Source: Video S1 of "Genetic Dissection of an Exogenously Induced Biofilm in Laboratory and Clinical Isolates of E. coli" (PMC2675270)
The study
The authors add a secreted sugar polymer, poly-N-acetylglucosamine (sPNAG), from the spent medium of E. coli ΔcsrA cultures, to other E. coli cells, and study the genetics of how cells respond.

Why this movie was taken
To look at the early stages of exposure. Wild-type MG1655 cells in LB with 0.1 U/ml sPNAG are filmed by light microscopy in a flow cell apparatus without flow. Single panel, greyscale, no fluorescent marker. The caption states one image every 30 s for the first three hours of exposure; the file has only 66 frames, so the real time per frame is uncertain. No clock or scale bar is visible. Video S2 is the counterpart without sPNAG.

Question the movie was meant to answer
How do the cells behave, relative to the surface and to each other, during early exposure to sPNAG, and when does any change occur?

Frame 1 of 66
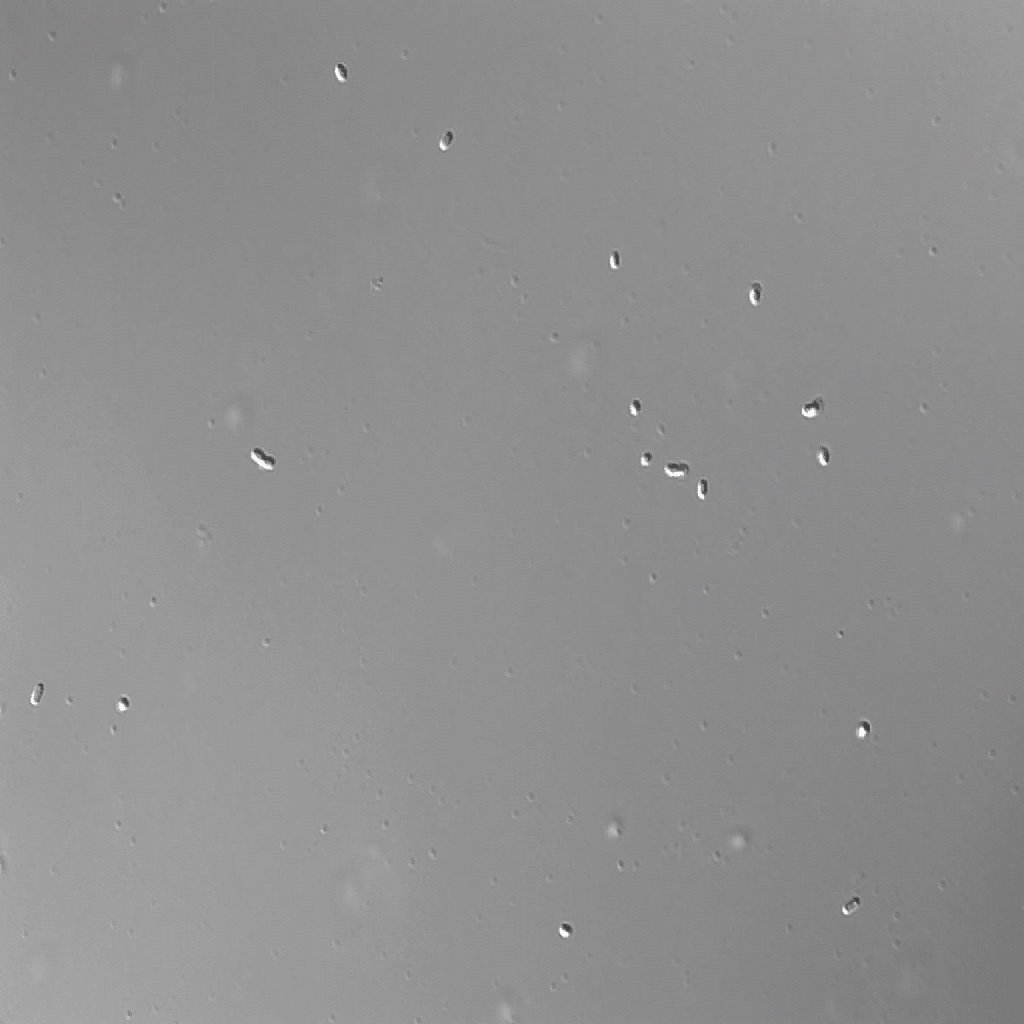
These are scattered *E. coli* cells resting at or near a flow-cell surface, with few neighbours close enough to touch. Wild-type MG1655 grows as rods that lengthen and divide at mid-cell; in liquid it can swim with flagella, and it can hold a surface with fimbriae and other adhesins. From other work, PNAG is a partly deacetylated, positively charged polymer made by the Pga proteins, and CsrA keeps its production low, which is why a ΔcsrA strain sheds it. The experiment supplies that polymer from outside and asks whether cells settle, stick to one another, or keep growing apart. The polymer could bridge negatively charged envelopes passively, or require a response from living cells.

At this start, about fifteen cells are in focus, mostly single. A few are bilobed, probably dividing cells or joined sisters, and the compact round ones are probably rods standing on a pole, so attached or settled at one end. One loose group of four lies close together without forming a clump. Soft blurs are probably cells suspended above the focal plane, a reserve that could still land. One frame cannot show motility or firm attachment, nor whether the cells are alive: UV-killed cells could keep these shapes, so growth and division will be the test.

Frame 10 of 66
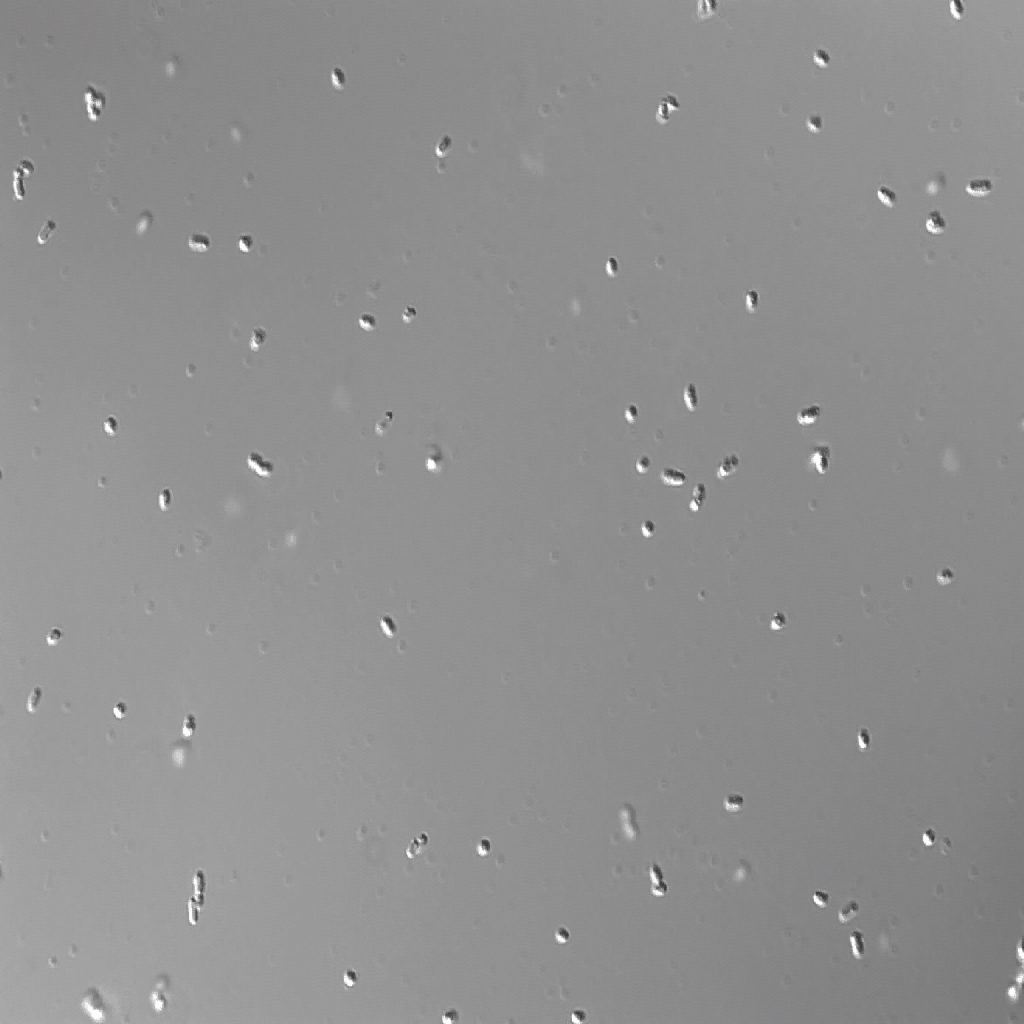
Cells are moving from suspension to the surface and staying there. In-focus cells rise from about fifteen to roughly fifty, a few more in nearly every frame, while all the original cells keep their places relative to one another. With no flow, gravity or swimming could bring cells down; the lack of visible departures suggests that fimbriae, other adhesins or bridging by sPNAG then hold them, although simple sedimentation could look similar. Out-of-focus cells keep appearing, which supports the idea of a suspended reserve.

Newcomers land across the bare surface, mostly singly. Several pairs or short chains probably arrived already joined, since they appear abruptly where no parent cell lay. Only one or two residents seem to gain a touching neighbour, so landing, not clumping, dominates. One compact cell now looks longer, probably because it tilted down. No resident clearly divides, so settlement explains most of the increase, and viability remains untested: dead cells could settle too.

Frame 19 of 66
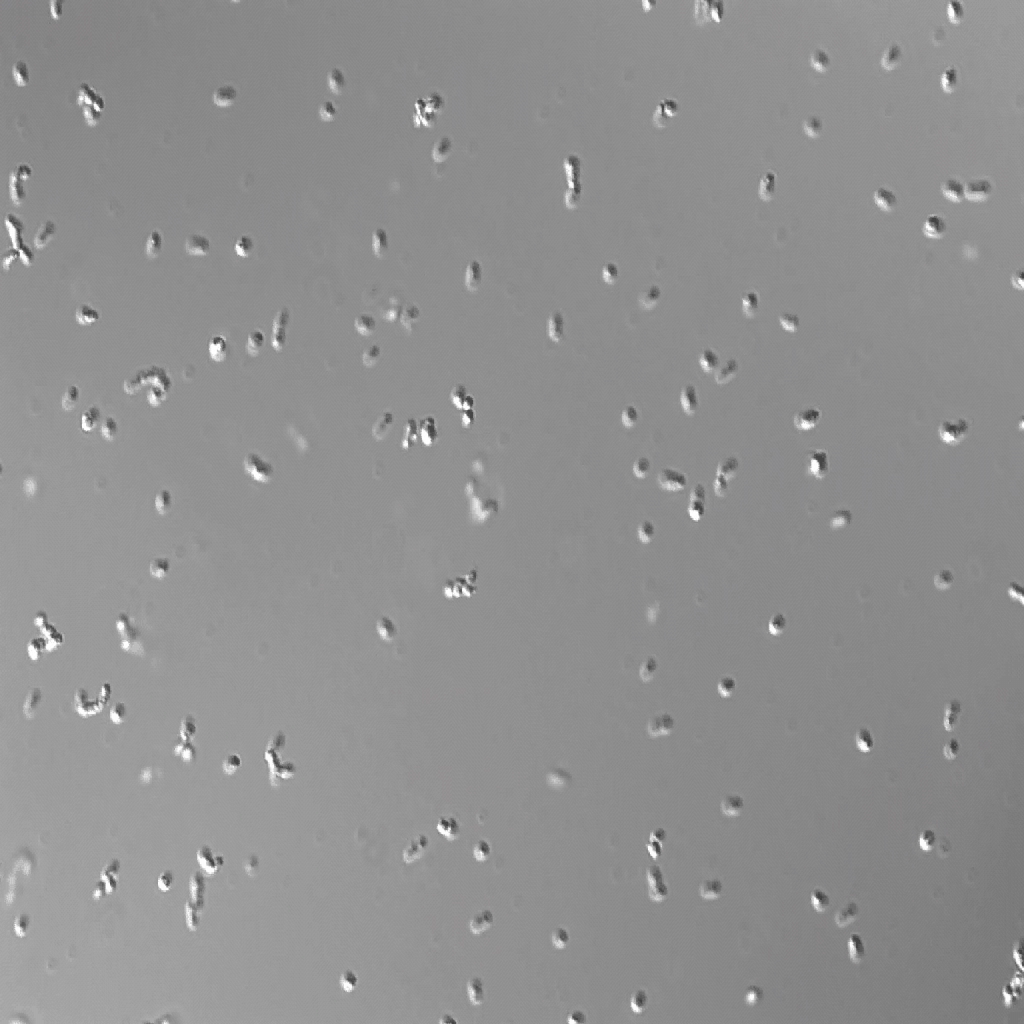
Settling continues, but the cells now increasingly arrive already joined. In-focus cells and groups roughly double to about a hundred, and the newcomers include chains, bent rows and knots of several cells alongside singles. Residents still hold their places. Many groups appear complete within one frame step, too fast for growth and division, so they probably assembled in suspension, where blurred chains of similar shape drift. sPNAG could bridge their envelopes there; cells that collect and clump before landing would fit better than simple sinking of singles.

Surface cells also collect partners: one lone resident gains neighbours stepwise into a short row (frames 12 to 16), and the row then draws in to a small bunch, so clumping and folding now accompany landing. A blurred chain wanders among these residents from frame 13, turning, bending and shifting by several cell lengths, so it is probably still free in the fluid just above the surface rather than tethered. A few such groups show near the surface for a frame or two and move off, but no clearly settled group is lost. No division is clear, so bridging of dead cells remains possible.

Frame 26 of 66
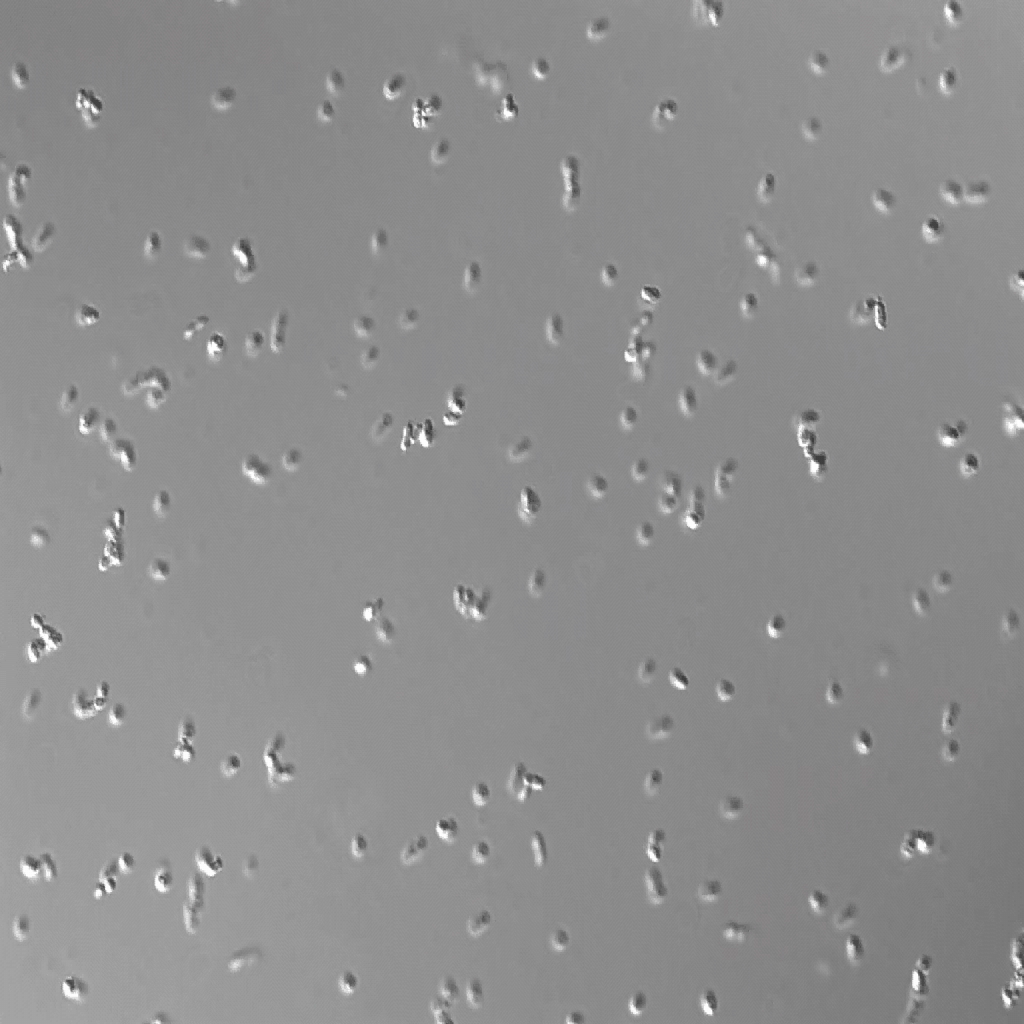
Cell-cell sticking now builds surface clusters more visibly, while the net gain in in-focus cells and groups slows. Two nearby but separate residents become ends of one continuous chain as newcomers fill the gap; another single cell gains a partner, and a small bunch enlarges. These partners appear within a frame or two while other residents keep their length, so capture explains the joining better than division. sPNAG bridging is a likely cause, though native adhesins could contribute.

Clumps also travel before they hold. The wandering chain noted earlier has folded when it settles at frame 22, and stays as a compact group. A tumbling group of about five cells wanders past settled singles, changing shape but staying together, and a second moves roughly the same way. Residual fluid motion probably carries them, although swimming members could help. A knot that touched down at frame 19 shifts and turns by about one cell length over the next few frames before it stays put, as if its first surface contacts were few. Within such clumps, cohesion therefore forms before firm contact with the surface, and a pass near residents does not ensure capture. Viability remains untested.

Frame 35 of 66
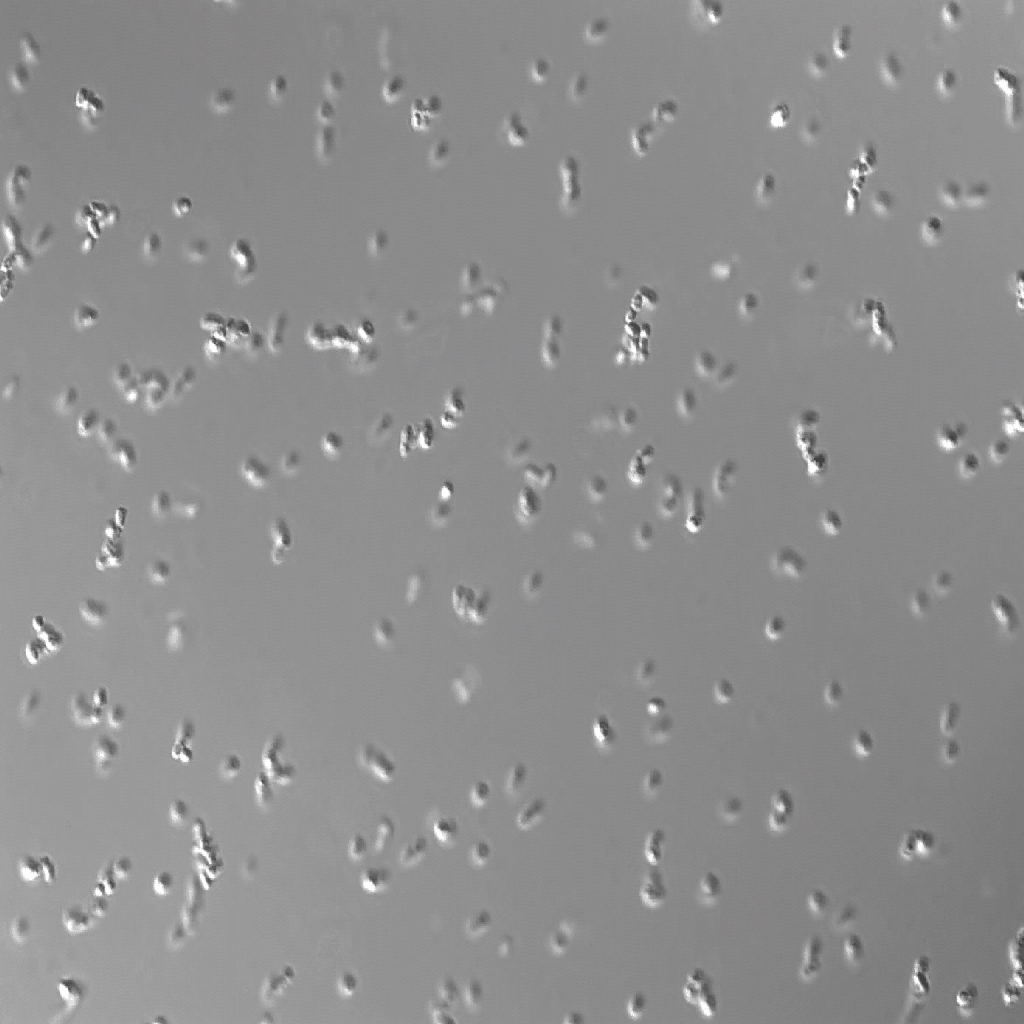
Cell-cell adhesion is now concentrating newcomers into larger surface clusters. One resident near a longer rod becomes the core of a four-to-five-cell clump, and a few cells that arrive nearby are joined into a crooked row one frame later. A loose group beside another resident closes up with it into about eight to ten cells, and a short chain gains a dense strand along its end. Each settled cell, probably with sPNAG bridging its envelope, can act as a seed, and a bigger clump offers more capture area.

Capture remains selective: many singles stay alone, and a resident flanked by two newcomers for a frame or two is alone again at frame 28. Compact cells that look sharp for a single frame are more probably passing overhead than landing and leaving, because the plane of focus has risen above the first settlers. One of those settlers loses about four-fifths of its contrast in a single step at frame 33, leaving a faint outline in place. It probably lost its cytoplasm rather than let go; in other work lysing E. coli leave faint cell-shaped ghosts (PMC3869158).

Residents that gain no partner show no obvious lengthening or division. At 30 s per frame that means little, and even at 2 min or more living cells could still be in lag, so passive clumping of killed cells stays plausible but untested.

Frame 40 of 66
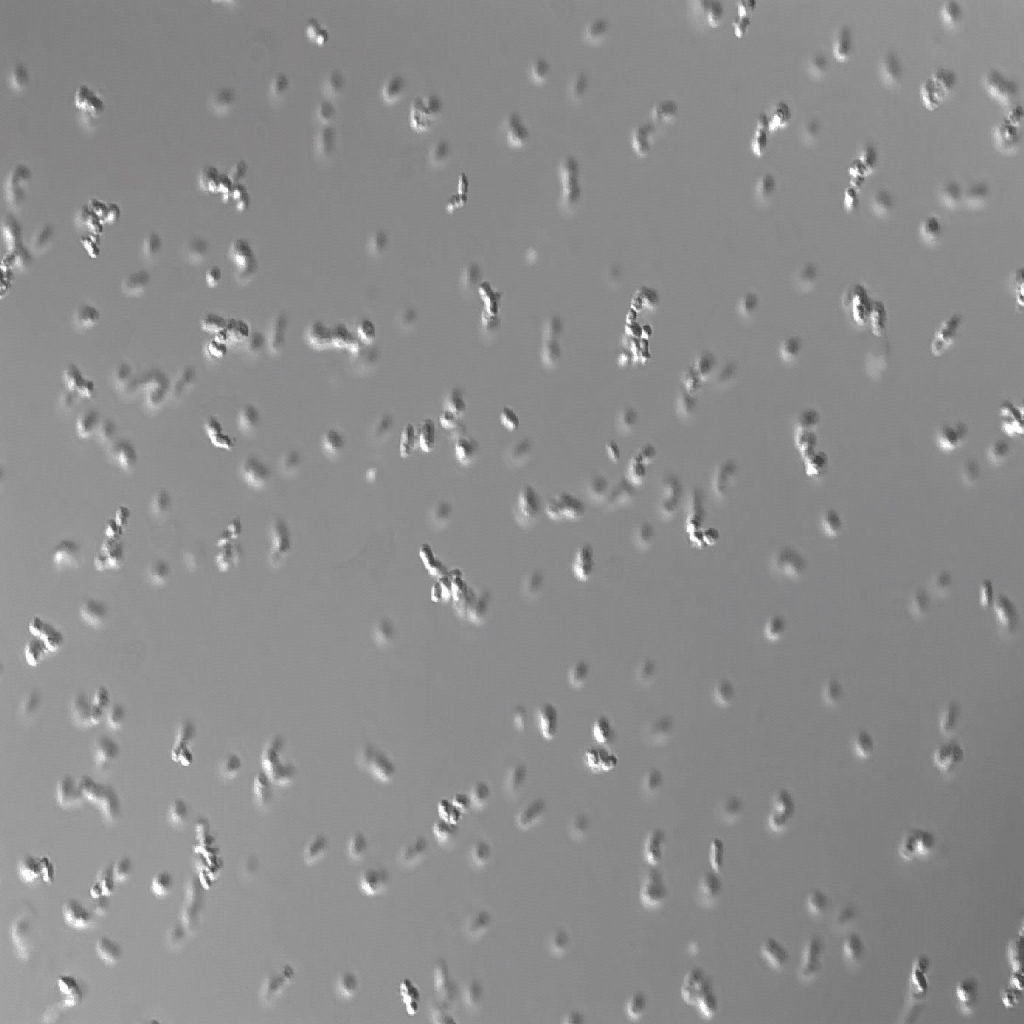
Cell-cell adhesion now joins whole clumps to clumps. A travelling group of several cells with a protruding rod turns end over end across bare surface, holds together, and meets a resident cluster, where it appears as one longer aggregate in the latest frame. Its path bends between steps, so residual flow alone fits less well; swimming members or local eddies are possible. Merging of this kind enlarges clusters faster than adding singles, but this junction is too new to call stable.

That same resident cluster earlier gained cells on one flank and lost them a frame later, so first contacts can fail, perhaps when too few sPNAG or adhesin bridges form. Elsewhere, a lone resident keeps a newly docked pair for several frames, and two separate cells become linked by newcomers filling the gap between them.

Many isolated residents still show no clear lengthening or division. Capture therefore continues to explain cluster growth, while viability remains untested.

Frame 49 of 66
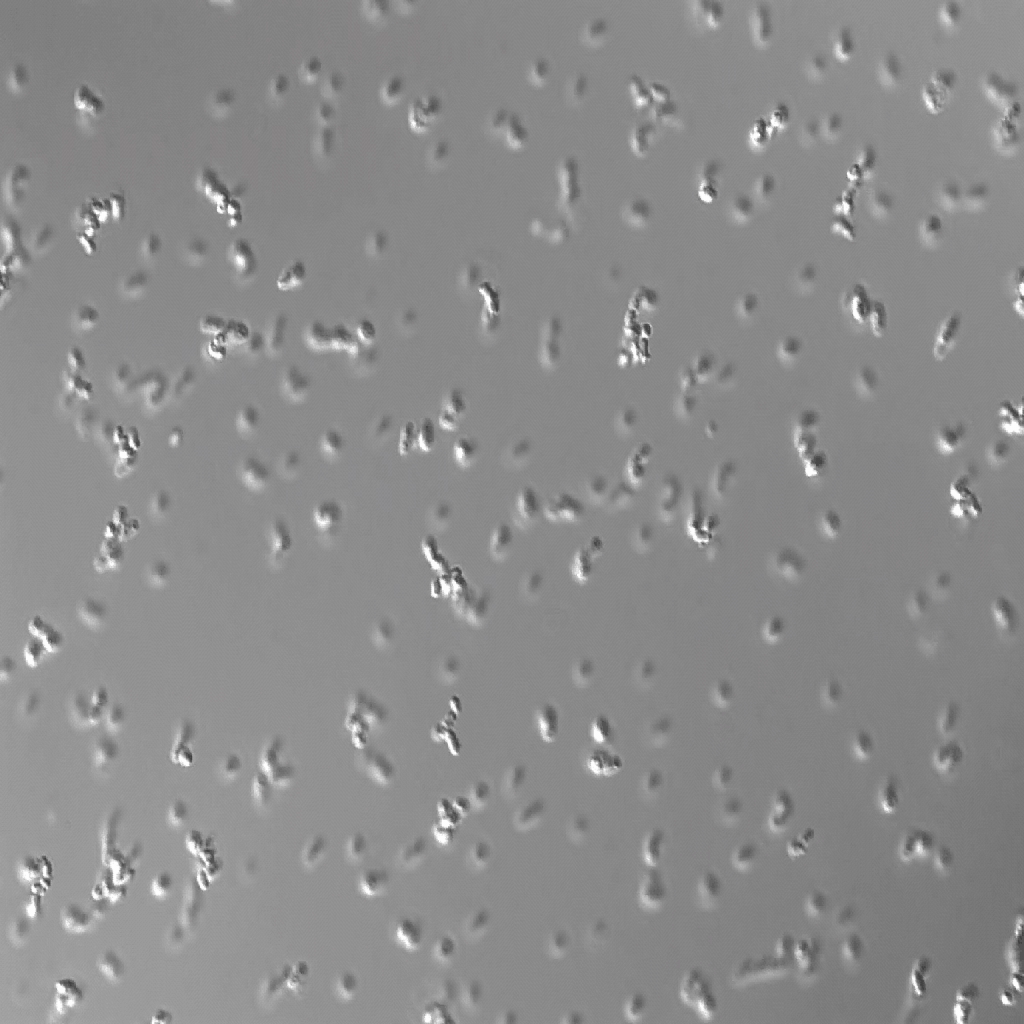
Cell-cell adhesion now reshapes clusters as well as enlarging them. A crooked group beside a short row swings toward it over several frames and joins it as a long, open chain, then draws in over two frame steps to a compact, branched cluster that persists, with one blurred arm still reaching out. Random jostling probably brings loose arms into contact and new sPNAG or adhesin bridges trap each fold, although motile members could also pull the chain together. More contacts per cell should make escape harder.

The clump-to-clump junction I called too new to judge has held throughout, so it is stable on this timescale. A lone rod gains a group of several cells that stays beside it, and another resident becomes the core of a dense bunch. Bare-surface landings thin out, from about four per frame at the start to fewer than two, although rising focus may hide some. Groups that come and go, including a Y-shaped one now moving past a cluster, shift between frames and had not settled; no clearly settled clump leaves. The tops of clusters stay sharp while flat-lying singles blur, so the clusters probably stand several cells high.

Two more residents fade abruptly in place (frames 43 and 49), probably by leaking their contents. Isolated residents still show no clear lengthening or division, so the population's viability remains unresolved.

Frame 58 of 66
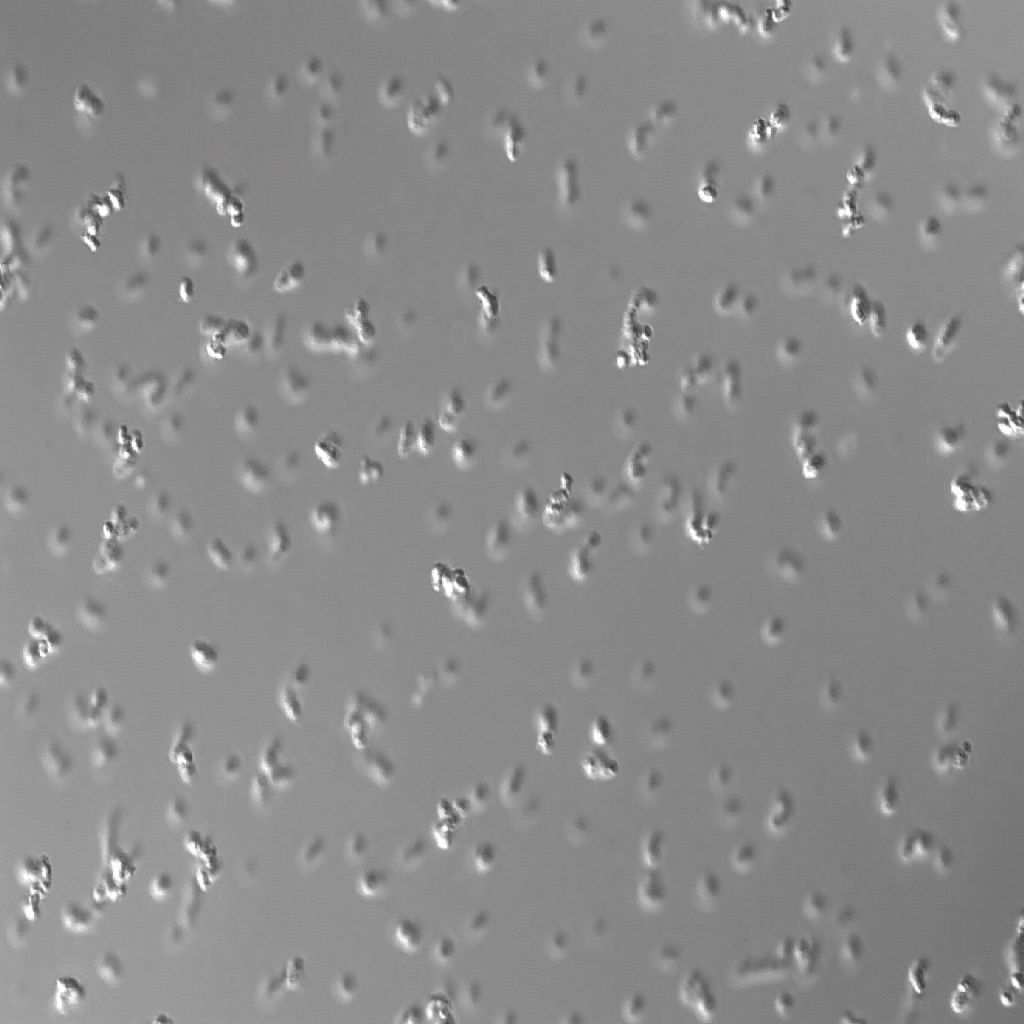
Cell-cell adhesion keeps remodelling clusters while surface capture continues. One branched aggregate keeps an extended arm until frame 56, then appears compact with its body broader where the arm joined, so the arm probably folded in rather than broke off. A cluster that draws in abruptly after a long open phase fits jostling followed by new sPNAG or adhesin bridges, though active pulling is not excluded.

The Y-shaped group seen moving earlier is captured: it passes the tail of that aggregate, crosses a lone resident, which is left with a partner, and at frame 52 docks beside a short resident row, where it rearranges into a persistent bunch. Another row gains a knot at one end. Some new cells and small groups settle on bare surface and stay. Retention remains incomplete: a compact clump lingers beside residents from frame 50 to 55, rocking within a few cell lengths, then moves off whole, so its internal bonds outlast whatever held it there.

Another settled cell fades abruptly in place at frame 50, probably another leak. Isolated residents show no clear lengthening or division, though they are now too blurred to measure well. Newcomers caught in sharp focus give a better test, and they are about as long as those that landed first (medians within roughly 15%). The suspended cells have therefore not visibly grown either, which fits killed cells, although a long lag or the shorter frame interval could look the same.

